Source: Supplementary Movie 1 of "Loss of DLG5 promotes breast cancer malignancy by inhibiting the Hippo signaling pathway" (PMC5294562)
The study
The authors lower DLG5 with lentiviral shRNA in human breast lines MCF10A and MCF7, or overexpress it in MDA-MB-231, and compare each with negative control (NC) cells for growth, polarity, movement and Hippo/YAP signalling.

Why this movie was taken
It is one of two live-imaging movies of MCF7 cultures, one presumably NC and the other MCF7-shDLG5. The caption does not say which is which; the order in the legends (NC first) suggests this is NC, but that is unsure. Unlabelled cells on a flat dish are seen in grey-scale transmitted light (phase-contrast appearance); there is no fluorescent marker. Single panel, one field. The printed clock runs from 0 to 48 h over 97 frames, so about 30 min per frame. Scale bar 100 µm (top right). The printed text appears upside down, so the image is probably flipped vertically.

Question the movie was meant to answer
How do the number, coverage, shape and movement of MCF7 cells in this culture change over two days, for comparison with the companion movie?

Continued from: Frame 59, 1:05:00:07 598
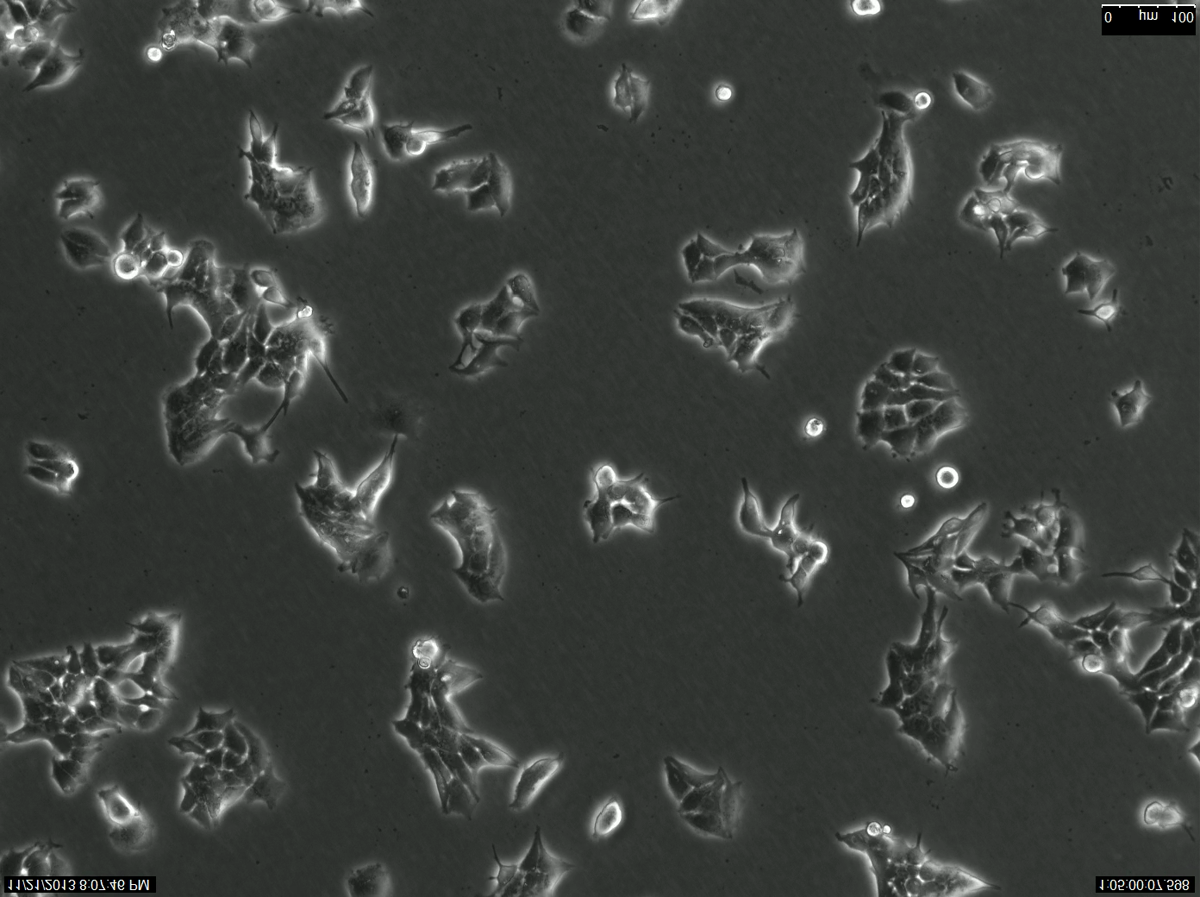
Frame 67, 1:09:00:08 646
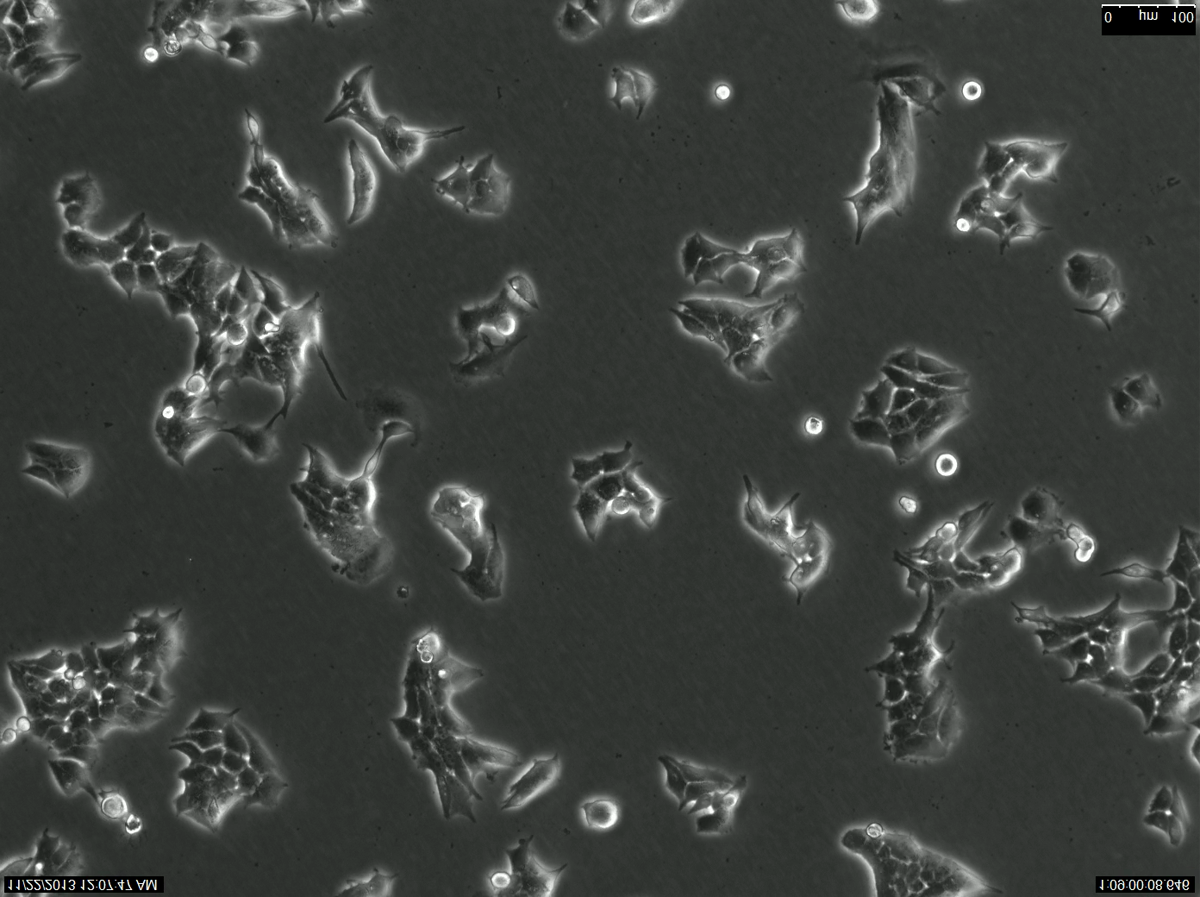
The MCF7 cells keep dividing, and rounding itself now redraws contacts. In the patch below the chain, one upright arm gives way by 31 h to a round cell standing free and a lobed cluster against the patch. The free cell is a doublet at 31.5 h; by 32.5 h a daughter spreads against the large, thin tip cell, still tied to the patch by a thin process. Cells in the right-hand group round up around 31–32.5 h, and part of the group separates. In other work mitotic cells, MCF7 included, grip the substrate less but their neighbours more (PMC10104879), so lost footing and tension probably part these groups.

At lower left, a thin spread cell collapses at 30.5 h into a small, lobed, bright body, probably dying by apoptosis; the cell touching it then rounds up by 31.5–32 h without dividing.

The curved patch beside the arm shows three rounded lobes at 31.5 h, compatible with multipolar division or overlapping daughters. The chain's upper round cells flatten into small packed cells by 31 h, and two spiked groups above it fuse by about 31.5–32.5 h.

The cell that rounded near the right-hand group at 28 h is still round, making ordinary mitosis unlikely and arrest or detachment likelier. A dense, bright body in the lower chain from 31 h may be a dying cell.

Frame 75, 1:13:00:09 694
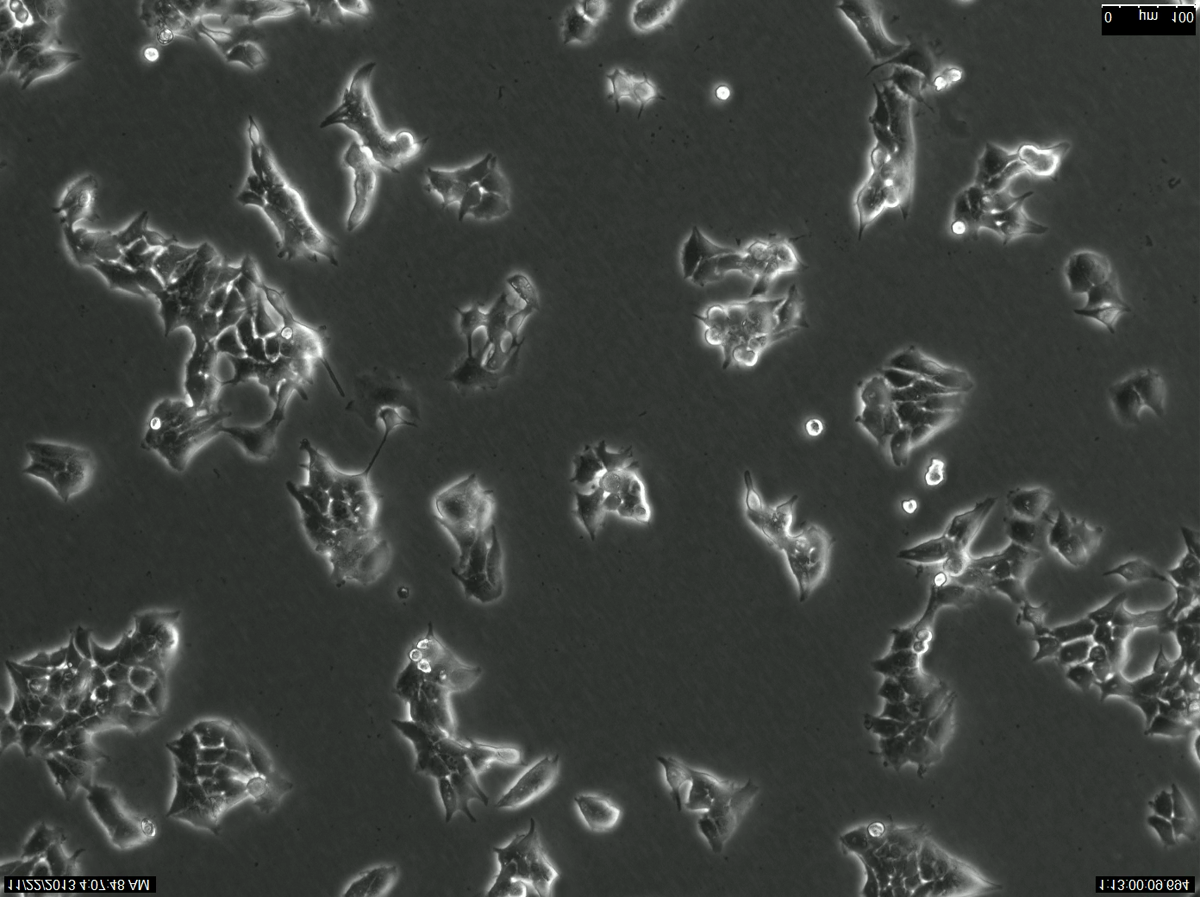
The MCF7 cells keep turning divisions into larger sheets. In the small group right of the spiked cells above the chain, one member is round at 34–34.5 h, flattening by 35 h, and by 36.5 h the group shows several flat cells with clear borders. The chain's round cells likewise sink into tightly packed neighbours. In the paired island right of centre, several cells round up at 36.5–37 h, probably the next mitoses.

Not every rounding is a division: the free round cell at lower left respreads by 35 h as one elongated cell, with the small dead-looking body still stuck to its end, so it probably lost and regained its grip when its neighbour collapsed.

Spreading cells also link the upper and far right-hand groups by about 35 h. In contrast, the spread cell below the chain holds on through an ever thinner, straighter strand, as if pulled taut.

The cell round since 28 h finally becomes irregular and lobed at 37 h; late mitotic exit or blebbing death could explain this. Another cell at upper right, round since 32.5 h, is now a doublet, making delayed division plausible there.

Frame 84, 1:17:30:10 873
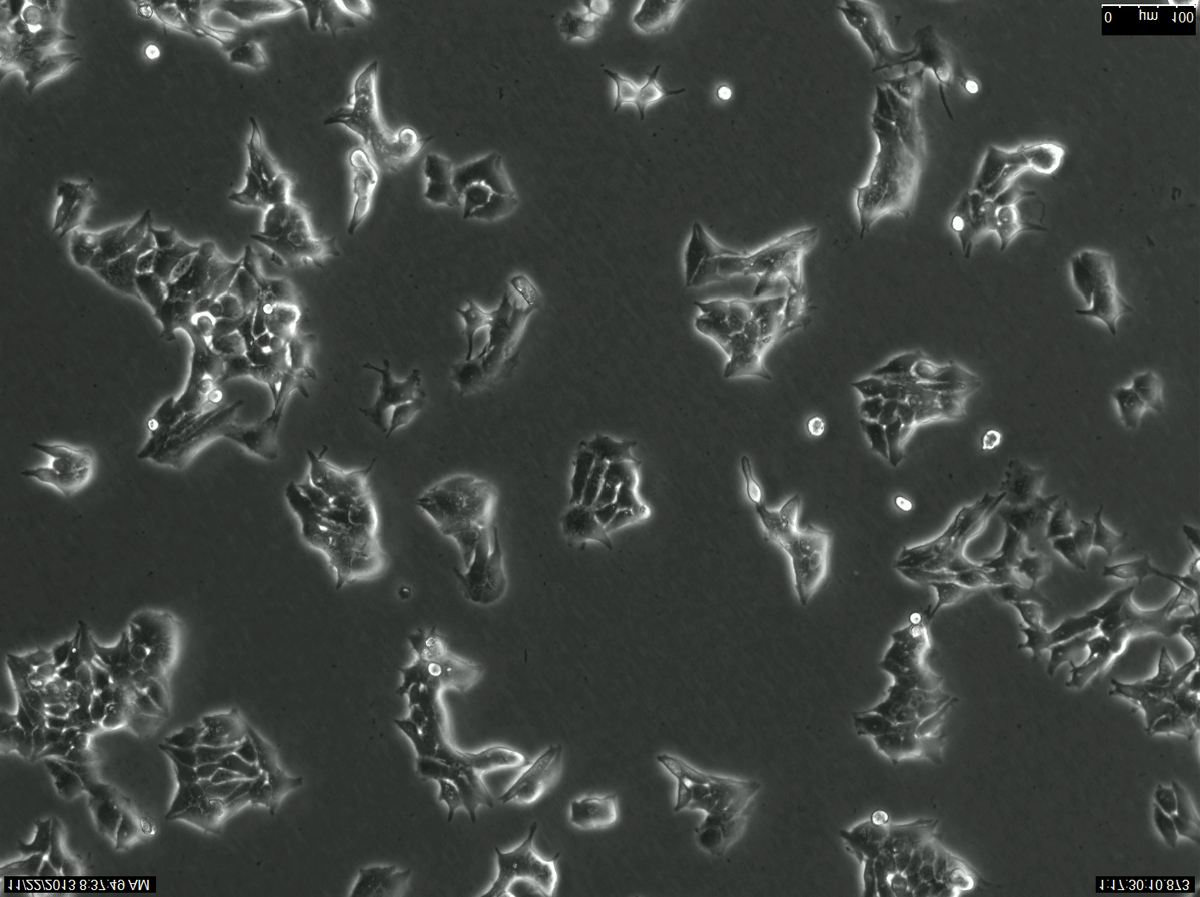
The MCF7 cells are in another round of division, and the islands mostly rebuild while weak bridges between them fail. In the paired island right of centre, the cells that were round at 37 h flatten by 39–40 h; the two halves then meet along one side, supporting my reading of them as mitoses. A large cell in the right-central island is round at 38.5–39 h, and by 40–41 h smaller close-set cells fill its place. At lower right, a cell round at 40 h gives way to two bright cells at 41 h, then flattens as that group parts from its neighbours. Several chain cells are newly round, and the spindle-shaped body near the top starts to round at one end at 41.5 h.

The taut strand below the chain breaks by 38.5 h, leaving a short stub on each side and freeing the branched cell, as expected if it carried tension. The right-hand column's narrow neck thins and parts by 41 h, probably because contraction outpulls few adhesions.

The cell round since 28 h keeps changing its lobed outline and has moved tens of micrometres without spreading, so late mitotic exit now looks unlikely; it is probably loosely attached and blebbing, or dying. Plenty of bare dish remains.

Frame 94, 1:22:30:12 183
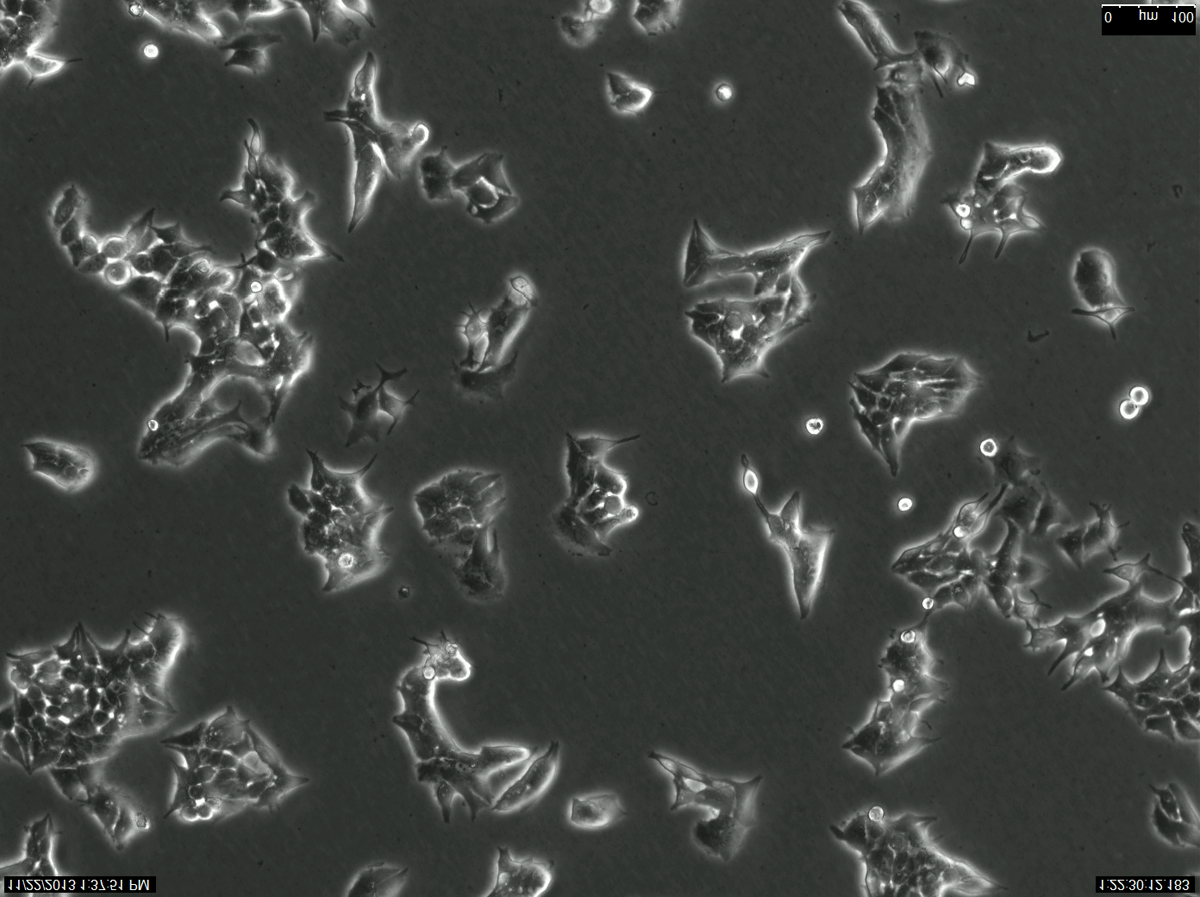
The MCF7 cells are now filling the chain by both fusion and division. The cell off its upper-left end joins it by 44 h, and the spiked group above gains a broader contact, so spreading probably lets cadherin junctions grow where protrusions meet. In the chain's narrow neck a doublet at 43 h flattens by about 44.5 h and the neck thickens, while new round cells appear in the upper arm by 46.5 h. The gap remains but has shrunk to roughly half its area at 33 h.

The two bodies that broke into lobes at 21.5 h round up again. In the top one, separate compartments round at its two ends in turn from 41.5 to 43 h; in the lower-centre one, lobes appear at 42–42.5 h and borders show as it flattens. Both therefore probably hold several cells, cycling about 20–21 h apart, and neither is arrested.

The isolated pair near the top rounds up at 42.5–43 h and has respread into a small compact patch by 46.5 h. The flat pair at far right becomes two bright spheres by 45 h, still round at 46.5 h; because two cells were present beforehand, these may be sisters entering mitosis together or detaching, rather than new daughters.

The lower-left island tightens into small, close-set cells. Crowding could restrain YAP there, though bare dish still surrounds most islands. Several unattached cells stay round.

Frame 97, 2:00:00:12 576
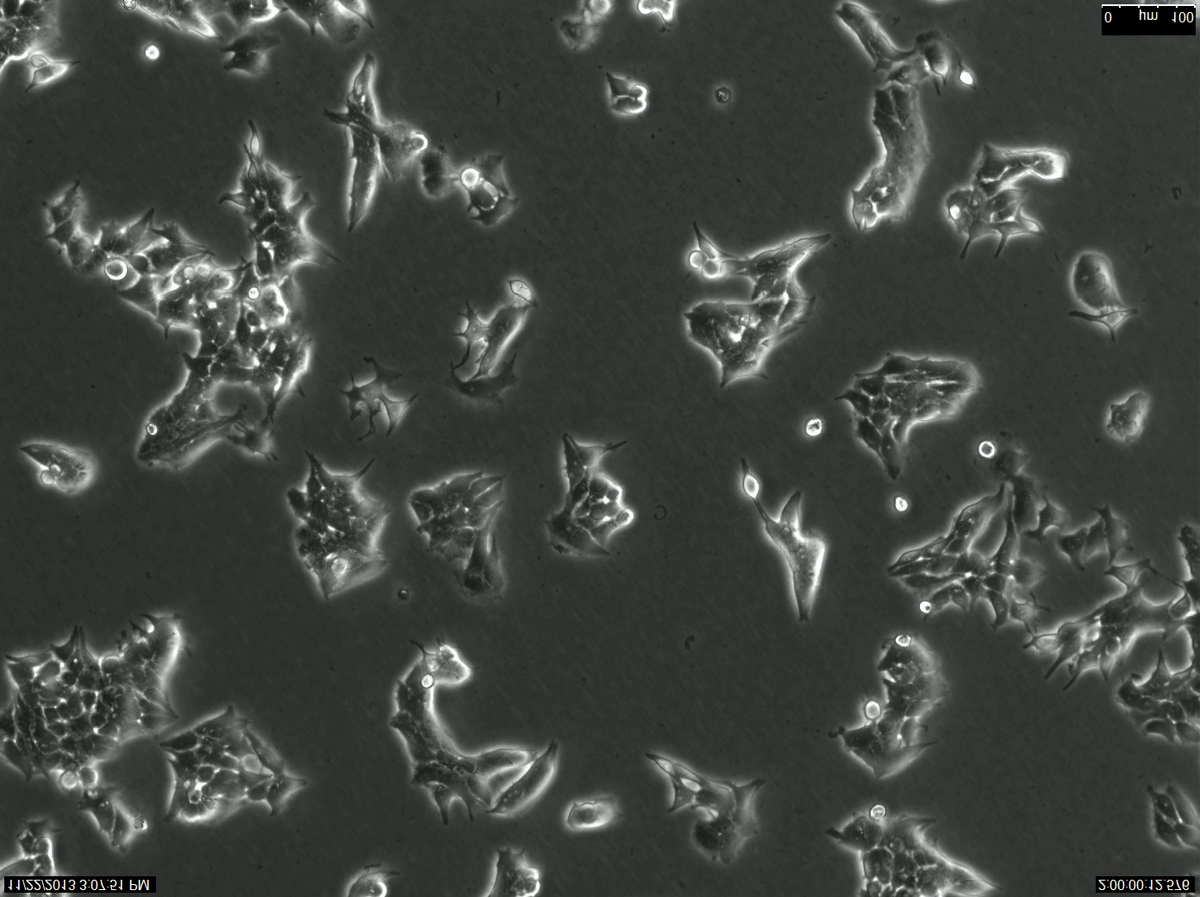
The MCF7 cells are still cycling at 48 h. The paired island's upper-left tip is flat at 47.5 h and carries two round cells at 48 h, either a fast division or two cells rounding together; a thin protrusion remains, probably an adhesion left during rounding. A doublet also appears at the lower-left island's edge, and a cell rounds up in the group beside the spiked cells. In the chain's upper arm, one of two round cells sinks back among its neighbours.

The far-right spheres flatten into one small patch by 48 h, so detachment, which I had left open, is now unlikely. In contrast, the isolated round cell near the top shrinks and loses its brightness from 47.5 h, probably dying.

Over two days, repeated division, respreading and fusion have made fuller, close-set islands with little single-cell travel. Much bare dish remains, so crowding is local, and DLG5's role needs the companion movie.

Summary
MCF7 cells balance adhesion to the dish, adhesion to each other and actomyosin tension, while mitosis repeatedly upsets that balance. At 0 h the cells are sparse and many are round. Over the first 7 h most flatten, extend protrusions and crawl short distances into neighbours, forming small islands. By 13 h these are sheets with clear borders, but contacts remain reversible: bridges form and fail, a taut strand snaps by 38.5 h, and a gap clear in the left chain by 14 h is still there, smaller, at 48 h. Divisions appear from about 1 h to the end, in islands and in isolated cells; where they can be followed, a cell rounds, becomes a doublet and respreads, often within 1–2 h. From about 21 h, islands grow increasingly from within as daughters pack between neighbours, while fusion continues, as when the spiked group joins the chain after 42 h. A few cells stay round for many hours; a thin cell at lower left collapses at 30.5 h and a round one near the top fades at 47.5 h, both probably dying. Junctions, tension, DLG5 and YAP are inferred or unseen.

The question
The movie answers this partly. Coverage roughly doubles, from about 17% to 36% of the field (halos included), rising steadily through 24% at 13 h and 29% at 25.5 h, so most of the dish is still bare. Cells were not counted, and early gains come largely from spreading, so this is not a doubling time; two small lineages, however, round up for division about every 20–21 h. Shape shifts from round and single to flat and close-set in islands, most clearly at lower left, but edges stay spiked and some cells elongated. Movement is mostly local edge remodelling and island drift; few spread cells travel far alone. This fits a cohesive epithelial culture. In the companion movie coverage rises about threefold, from roughly 27% to 80% or more, and cells link into networks around shrinking gaps. That fits the companion being the knockdown if DLG5 restrains growth, but it starts denser, its printed dates are nine days earlier, and there is one field each, so neither the labels nor DLG5's effect is settled.

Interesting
1. Two isolated bodies break into three or four lobes at 20.5–21.5 h. Each was a doublet in the first 1.5 h and rounds again, in separate parts, at 41.5–43 h. The simplest reading is tightly packed sisters dividing almost in step about every 20–21 h. Failed cytokinesis followed by multipolar mitosis, known in MCF7 (PMC6721694), remains possible, especially for the top one. Moderate confidence in the timing, low in the mechanism. Test with labelled histone, tubulin and membrane.

2. The chain's gap persists for over 30 h despite nearby divisions, though it narrows late. Tension along its rim may balance adhesion, or its cells may simply adhere poorly to that substrate. The persistence is certain, the cause is not. Test by laser-cutting the rim, blocking myosin with blebbistatin, and imaging E-cadherin.

3. Rounding often coincides with contact loss, and respreading with repair (23–25.5 h, 31–32.5 h). Since mitotic MCF7 cells grip the substrate less but neighbours more in other work (PMC10104879), loss of footing may matter more than weaker junctions. Moderate confidence in the association. Test by comparing contact loss with and without division block, with E-cadherin and nuclear markers; repeating this after DLG5 knockdown would show whether polarity proteins aid repair.

